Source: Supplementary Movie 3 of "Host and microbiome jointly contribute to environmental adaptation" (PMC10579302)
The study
The authors keep a genetically diverse laboratory population of the nematode Caenorhabditis elegans (A0, derived from 16 inter-crossed natural isolates) in boxes of non-sterile laboratory compost made of soil and decomposing fruit and vegetables. The boxes were started with a mixture of 43 bacterial strains (CeMbio43); other microbes could enter with the plant material. Worms and microbes are later collected and tested in different combinations.

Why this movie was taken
It is part of the description of the mesocosm method. It shows a compost sample from the mesocosm experiment with M9 buffer added, the step used to collect worms. Single view, colour, light background; no stain or fluorescent marker is described, and the coloured patches at the bottom are not explained. The box, sampling day, magnification, frame interval and scale are not given. Supplementary Movie 2 has nearly the same description; this file was matched by file order.

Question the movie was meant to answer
What can be seen of the worms in a mesocosm compost sample under M9 buffer, where are they, and do they move?

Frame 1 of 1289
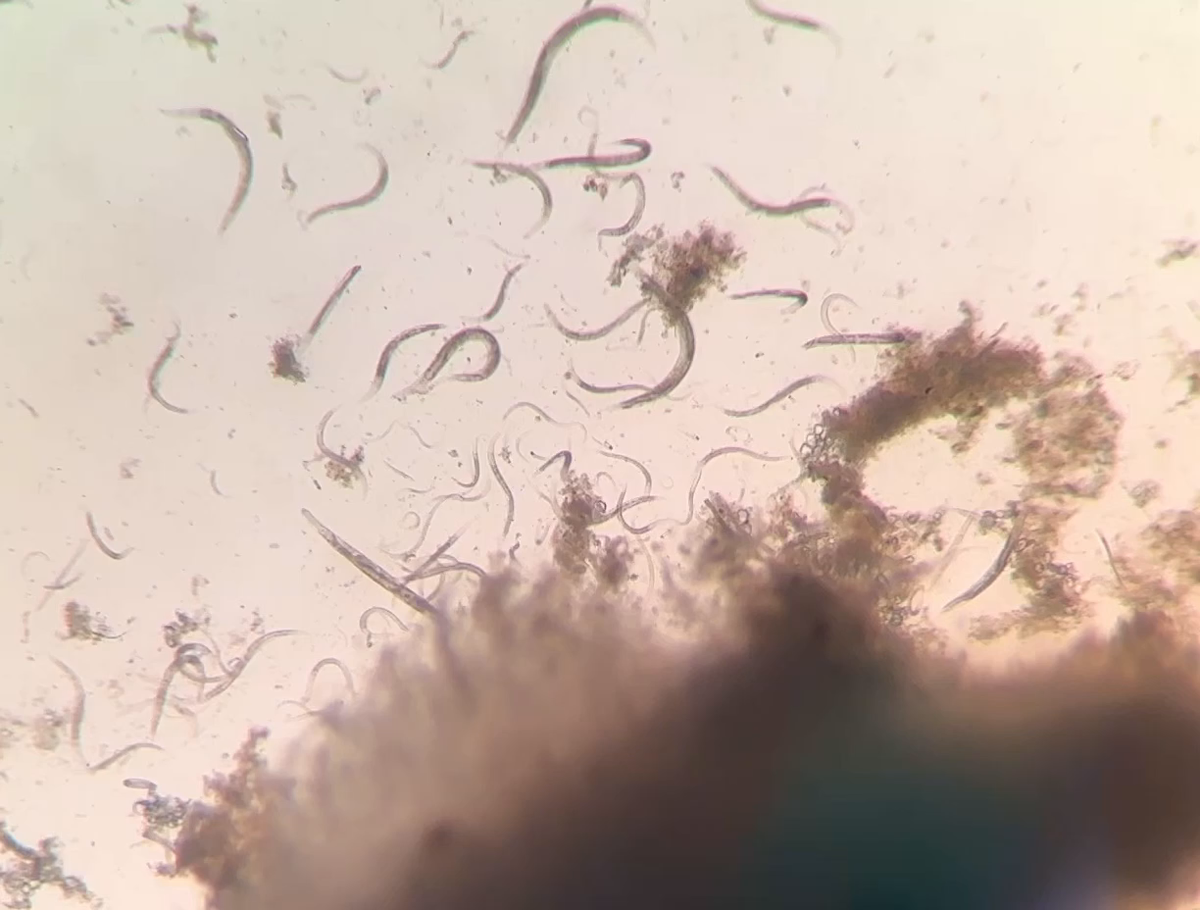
This compost sample holds a crowded nematode population, with worms of very different lengths and thicknesses lying around a clump of decaying plant matter and soil. In C. elegans, a muscular pharynx pumps in and grinds the bacteria that grow on such material, and fat- and granule-filled intestinal cells absorb the products; the darker bodies here, seen without stain, probably owe much of their density to that gut and, in adults, to the gonad and eggs. Neither feeding nor egg laying can be seen, but the size range suggests larvae alongside adults, so the population has probably been reproducing in the box. Non-sterile compost could also carry in other nematodes, and outline alone cannot identify the species. The ring-like bodies on the clump's fringe may be plant or fungal cells.

M9 is a salt buffer that supplies no food but lets worms float free of the compost. Body-wall muscles, contracting alternately on the dorsal and ventral sides, normally drive crawling on surfaces and faster C-shaped thrashing in liquid. Dozens of worms already lie in the open buffer, many bent into C-shapes or hooks, while others have part of the body hidden in debris. These postures suit swimming, but only later frames can show whether the worms are moving.

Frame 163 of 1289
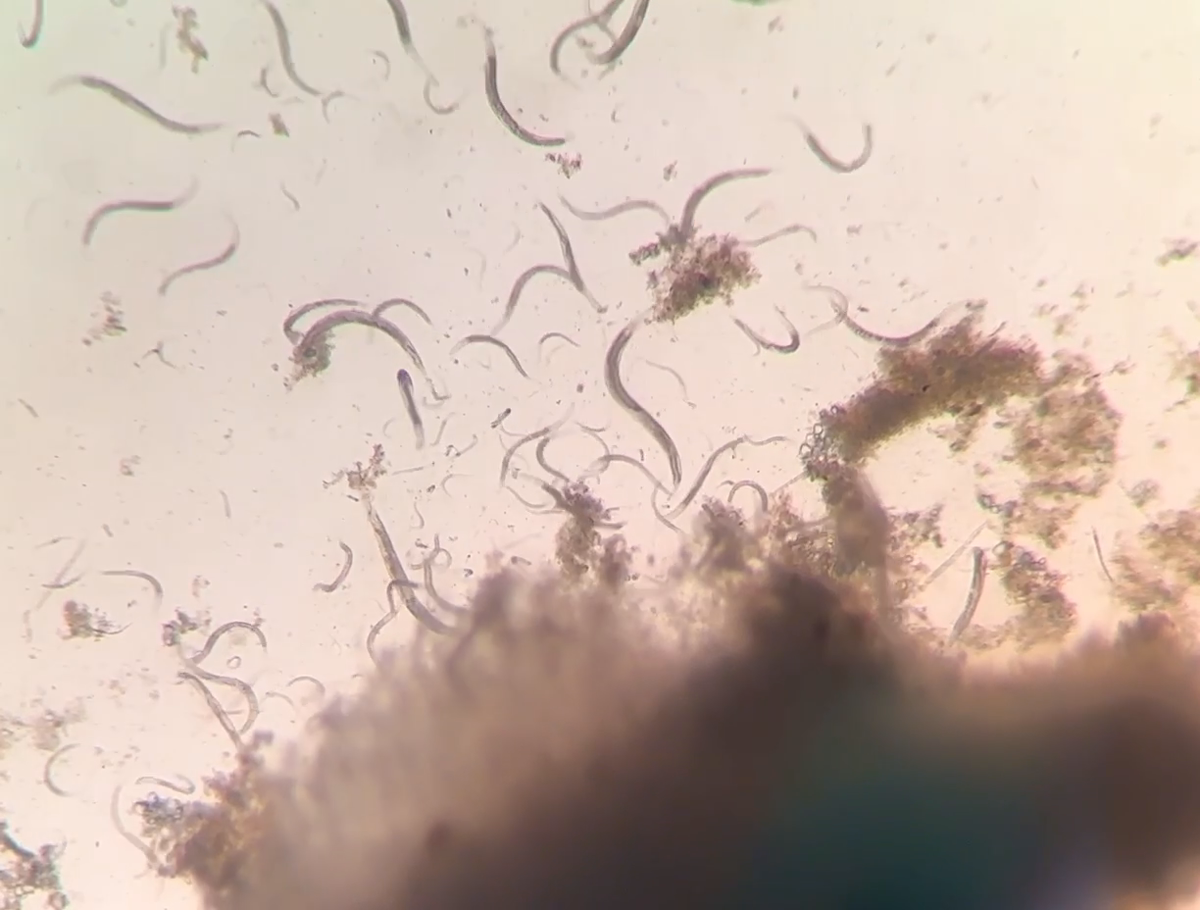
The worms are alive and swimming. Their bodies bend one way and then the other, while most debris stays put, so muscle rather than buffer flow is moving them. The large worm at the small floating clump curves to one side, swings to the other and straightens while one end stays at the debris; by now most of its body is clear. The large worm at the edge of the main mass also flexes repeatedly with its rear part hidden there. In C. elegans, cholinergic motor neurons excite muscle on one side while GABA neurons relax the opposite side, producing such reversals.

Smaller worms, probably larvae, also change posture and position, so activity spans the size classes. The small clump shifts slightly, probably pushed by worms. A few thin, straight bodies beside the outlying debris barely change and could be quiescent or dead worms, or fibres. Without a frame interval, beat rate cannot be measured.

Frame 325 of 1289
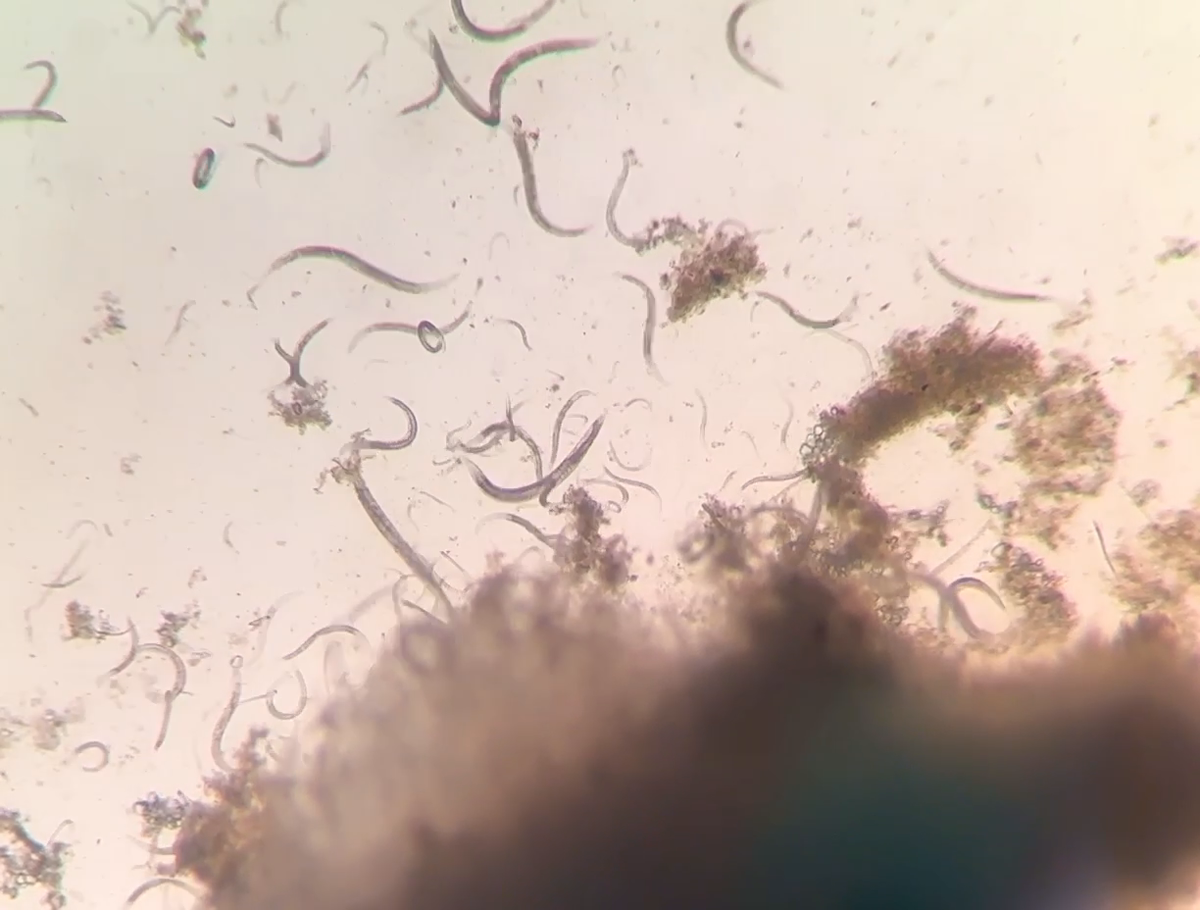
Swimming now carries some worms from place to place, while others beat without getting away from the debris. The large worm that had come clear of the floating clump bends from side to side and ends up about a body length away, among smaller worms beside an outcrop of the main mass. Such travel requires the bends to run along the body as a wave; in C. elegans, motor neurons sense the bend in front and help pass it backward, though the wave's direction cannot be read here.

The large worm at the compost edge still swings its free end widely with its rear hidden, so its effort yields little displacement. Another large worm has left a smaller debris tuft, which has shifted, probably tugged by its occupants. Brief rings are probably deep coils, or bends seen partly end-on. Worms both leave and reach debris, so there is no clear collective dispersal. The thin straight body beside the outlying debris remains unchanged, weakening the case for an active worm.

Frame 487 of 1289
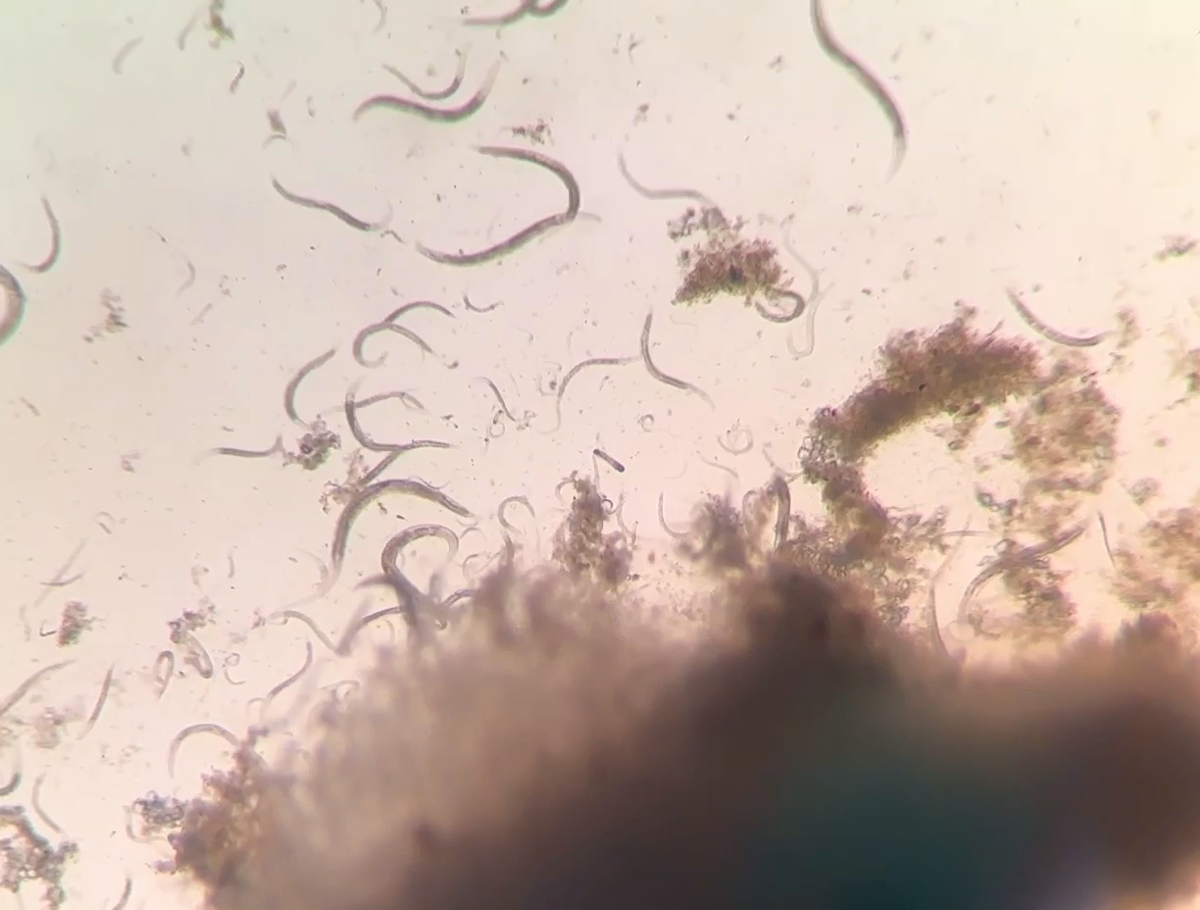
Free swimmers keep travelling, and some now come back to the compost rather than leaving it. The large worm that had left the floating clump beats its way along the compost edge until it crosses the worm still anchored there, so escaping one piece of debris does not mean dispersing. In C. elegans, odour-sensing neurons such as AWC can steer worms toward bacteria, but one path cannot separate steering from chance collision. Another large worm shifts gradually through open buffer until its end meets that of a second one. Their ends then stay together or overlapping for about 50 frames while both keep bending, with no sign of the coiling expected in mating.

Several smaller worms appear as rings, hooks or short rods for a moment. Worms bend mainly in the dorsal-ventral plane, and in free liquid they can roll, so this plane is probably being seen edge-on. That supports the earlier reading of the rings.

The floating clump turns slightly while a worm flexes beside it, probably pulling on it. The thin straight body by the outlying debris still does not bend.

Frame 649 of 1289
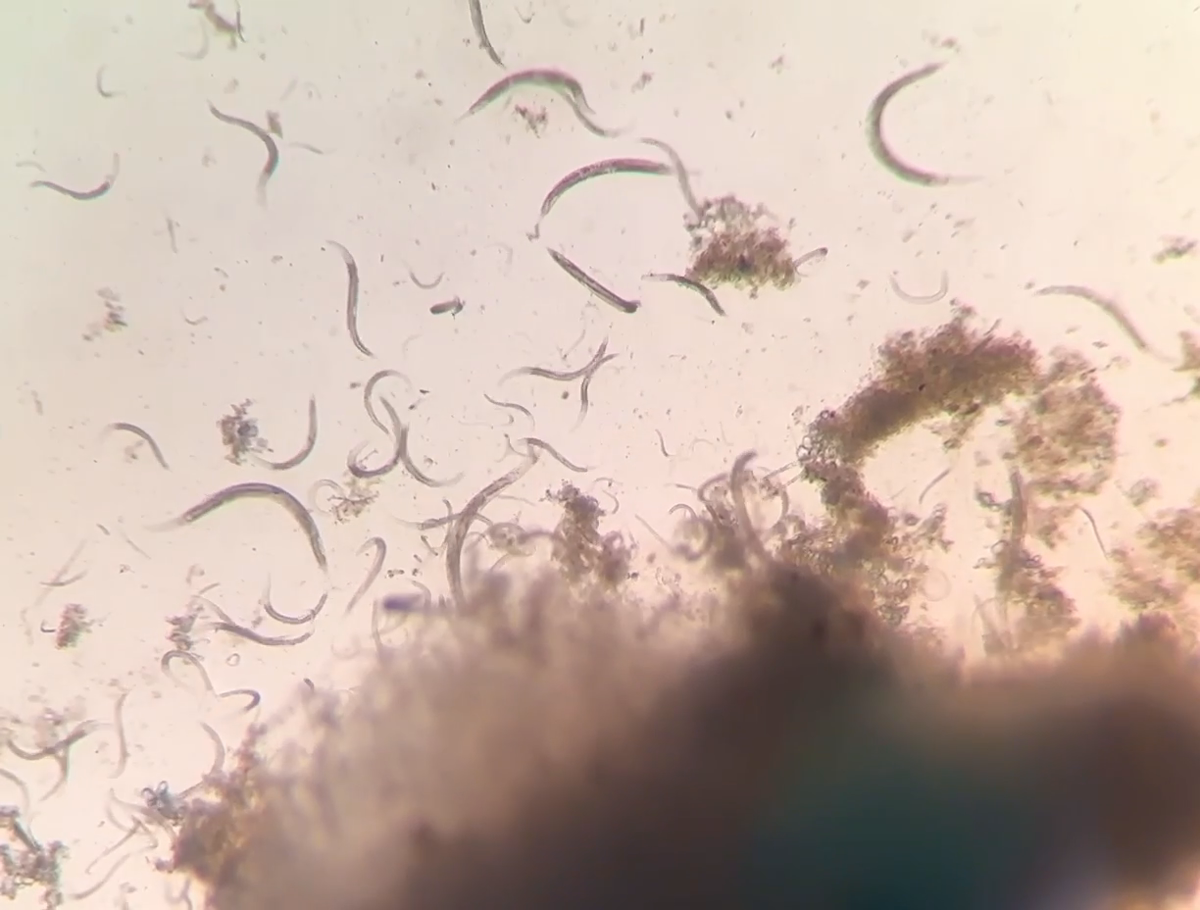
The worm that seemed anchored at the compost edge turns out to be able to move its anchorage. It curls its free end down into a coil against the edge, slides along the compost, and apparently the same animal then stands with its base hidden about half a body length away, beside the next outcrop, all within about 50 frames. Being rooted is therefore not the same as being trapped, although the animal is partly hidden during the shift.

The two large worms that had met in open buffer cross, stay overlapped for much of the interval and then part, one ending up against the floating clump. Both keep bending while crossed, and neither coils around the other, so a chance encounter is likelier than mating. The large swimmer at the compost edge now turns away from it into open buffer, so returning to the compost was not a lasting preference.

Another large worm, away from the debris, flips between curves but stays within about a body length. In water-like fluid, each C. elegans stroke gains only a fraction of a body length, so vigorous beating can produce little travel.

One small worm shortens from a rod to a dark stub almost in place, and another rod becomes a loop, strengthening the edge-on reading. The straight body by the outlying debris remains still.

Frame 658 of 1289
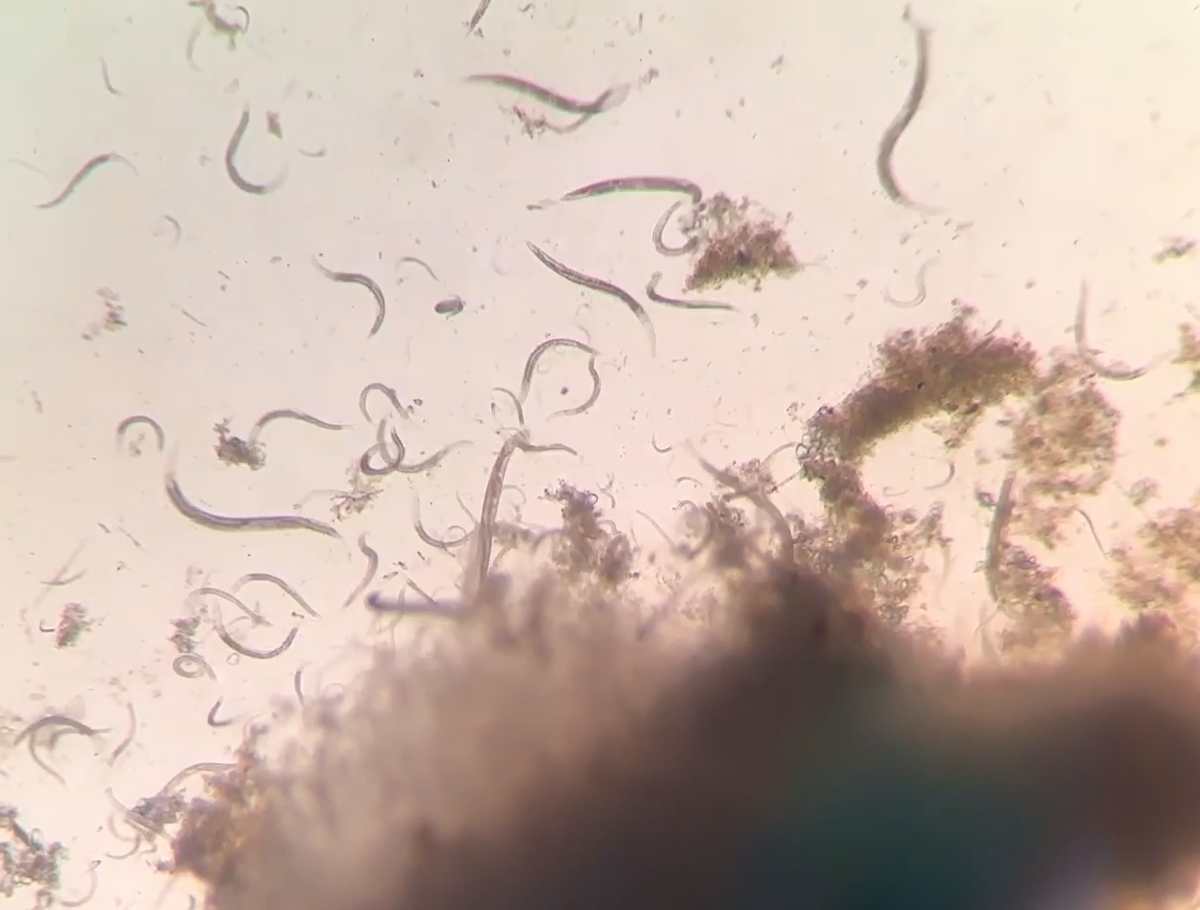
Over these few frames several worms make about half a swimming beat, and the wave's direction can now be read. In the large free worm farthest from the compost, one half swings into a new curve while the other keeps the old bend, turning a C into a shallow S. The large worm near the compost edge likewise reverses first at its outer end, the end nearer the compost lagging. The bend therefore travels along the body; in forward-swimming C. elegans it starts at the head, so the leading ends are probably heads.

A smaller worm attached to a debris tuft reverses its curve with little travel, and a worm rooted in the compost sweeps its free end across: the muscles work, but the anchor absorbs the stroke. Another worm's dark, blunt end extends into a pale tip, fitting an end that had been bent partly toward or away from the viewer. One ring seems to be two worms meeting end to end, so not every ring is a single coiled or edge-on worm.

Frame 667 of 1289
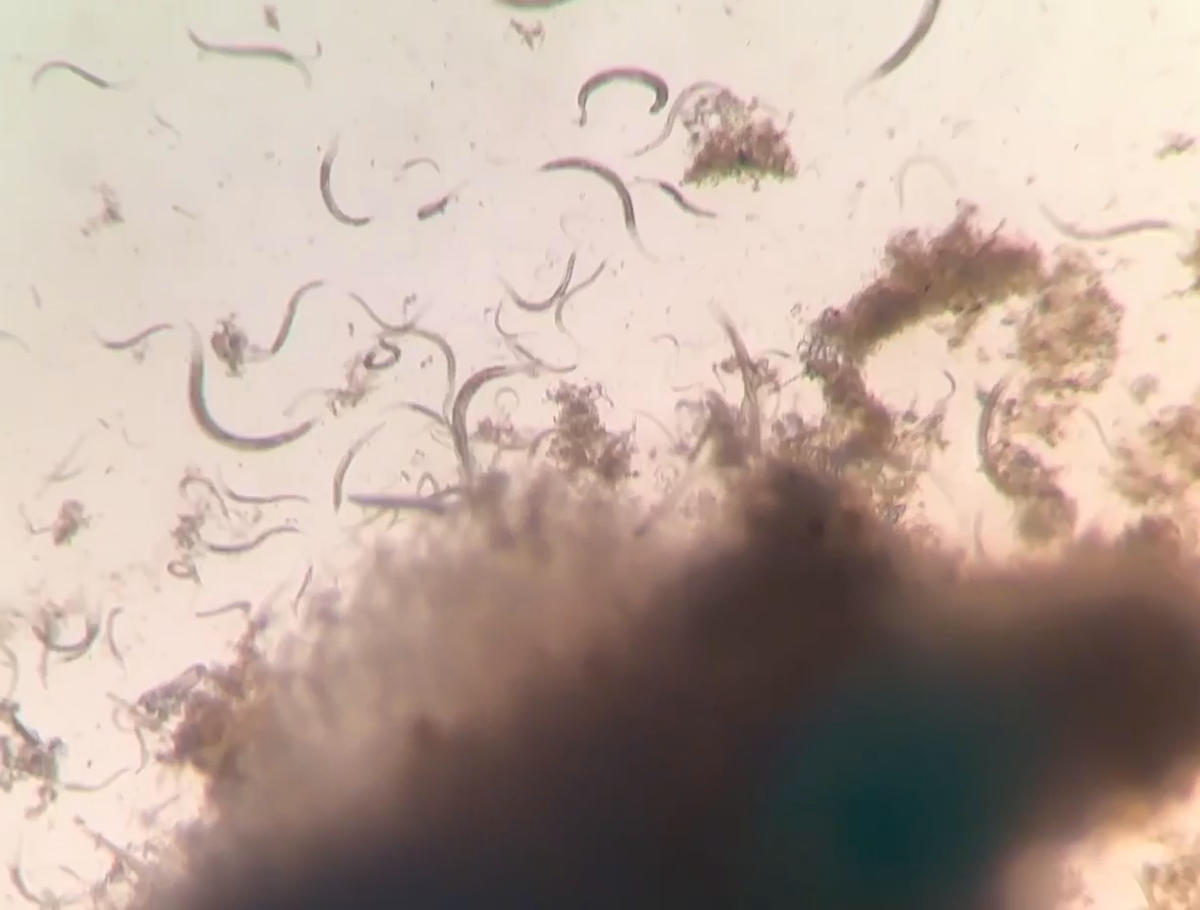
The swimmers complete the bends that were only partly formed before, because the contraction wave has now reached the lagging part of the body. The large worm near the compost edge turns from a shallow S into one deep C as its inner end follows its outer end, strengthening the reading that the wave runs along the body. Debris and worms also shift together across the view; that is movement of the sample or microscope, not swimming.

Relative to the floating clump, the large worm whose end touched it tightens into a deep C and comes clear. The smaller worm there also changes its curve but stays at the clump. Two worms rooted in the compost are out of step: the one beside the outcrop goes from upright to hooked over, while another nearer the ring of debris hooks over and then straightens upright. In both, the hidden part probably acts as a pivot.

The supposed ring opens into two separately bending bodies, confirming that it was two worms. The short dark stub lengthens into a rod, as expected if it had been foreshortened.

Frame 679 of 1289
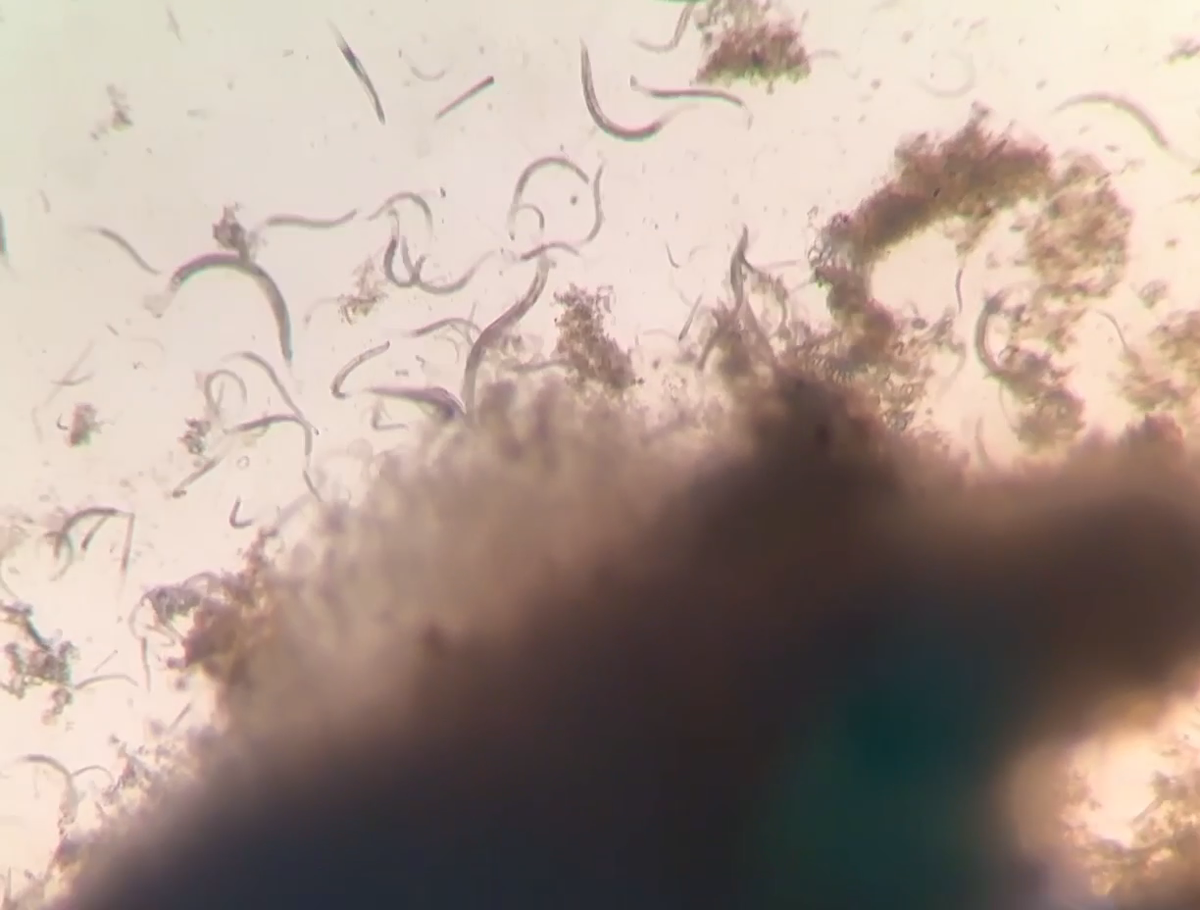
The swimmers now throw the return stroke: muscle on the opposite side of the body contracts, so each bend is replaced by its mirror image. The large worm near the compost edge passes from a deep C through a shallow S into the opposite C. Its outer end again reverses first, as in the previous half-beat, strengthening the reading that this end is the head. The large free worm nearest the floating clump reverses too, at a similar pace, as expected if each animal runs its own alternating motor rhythm.

The worm rooted in the compost unhooks and extends outward in a gentle S, its base still hidden. A compact ring opens into a loose U, so this one was probably a single tightly coiled worm, unlike the earlier pair. The former stub lengthens further but stays straight, probably with its bends still edge-on. The whole scene shifts together, so the common displacement is not swimming.

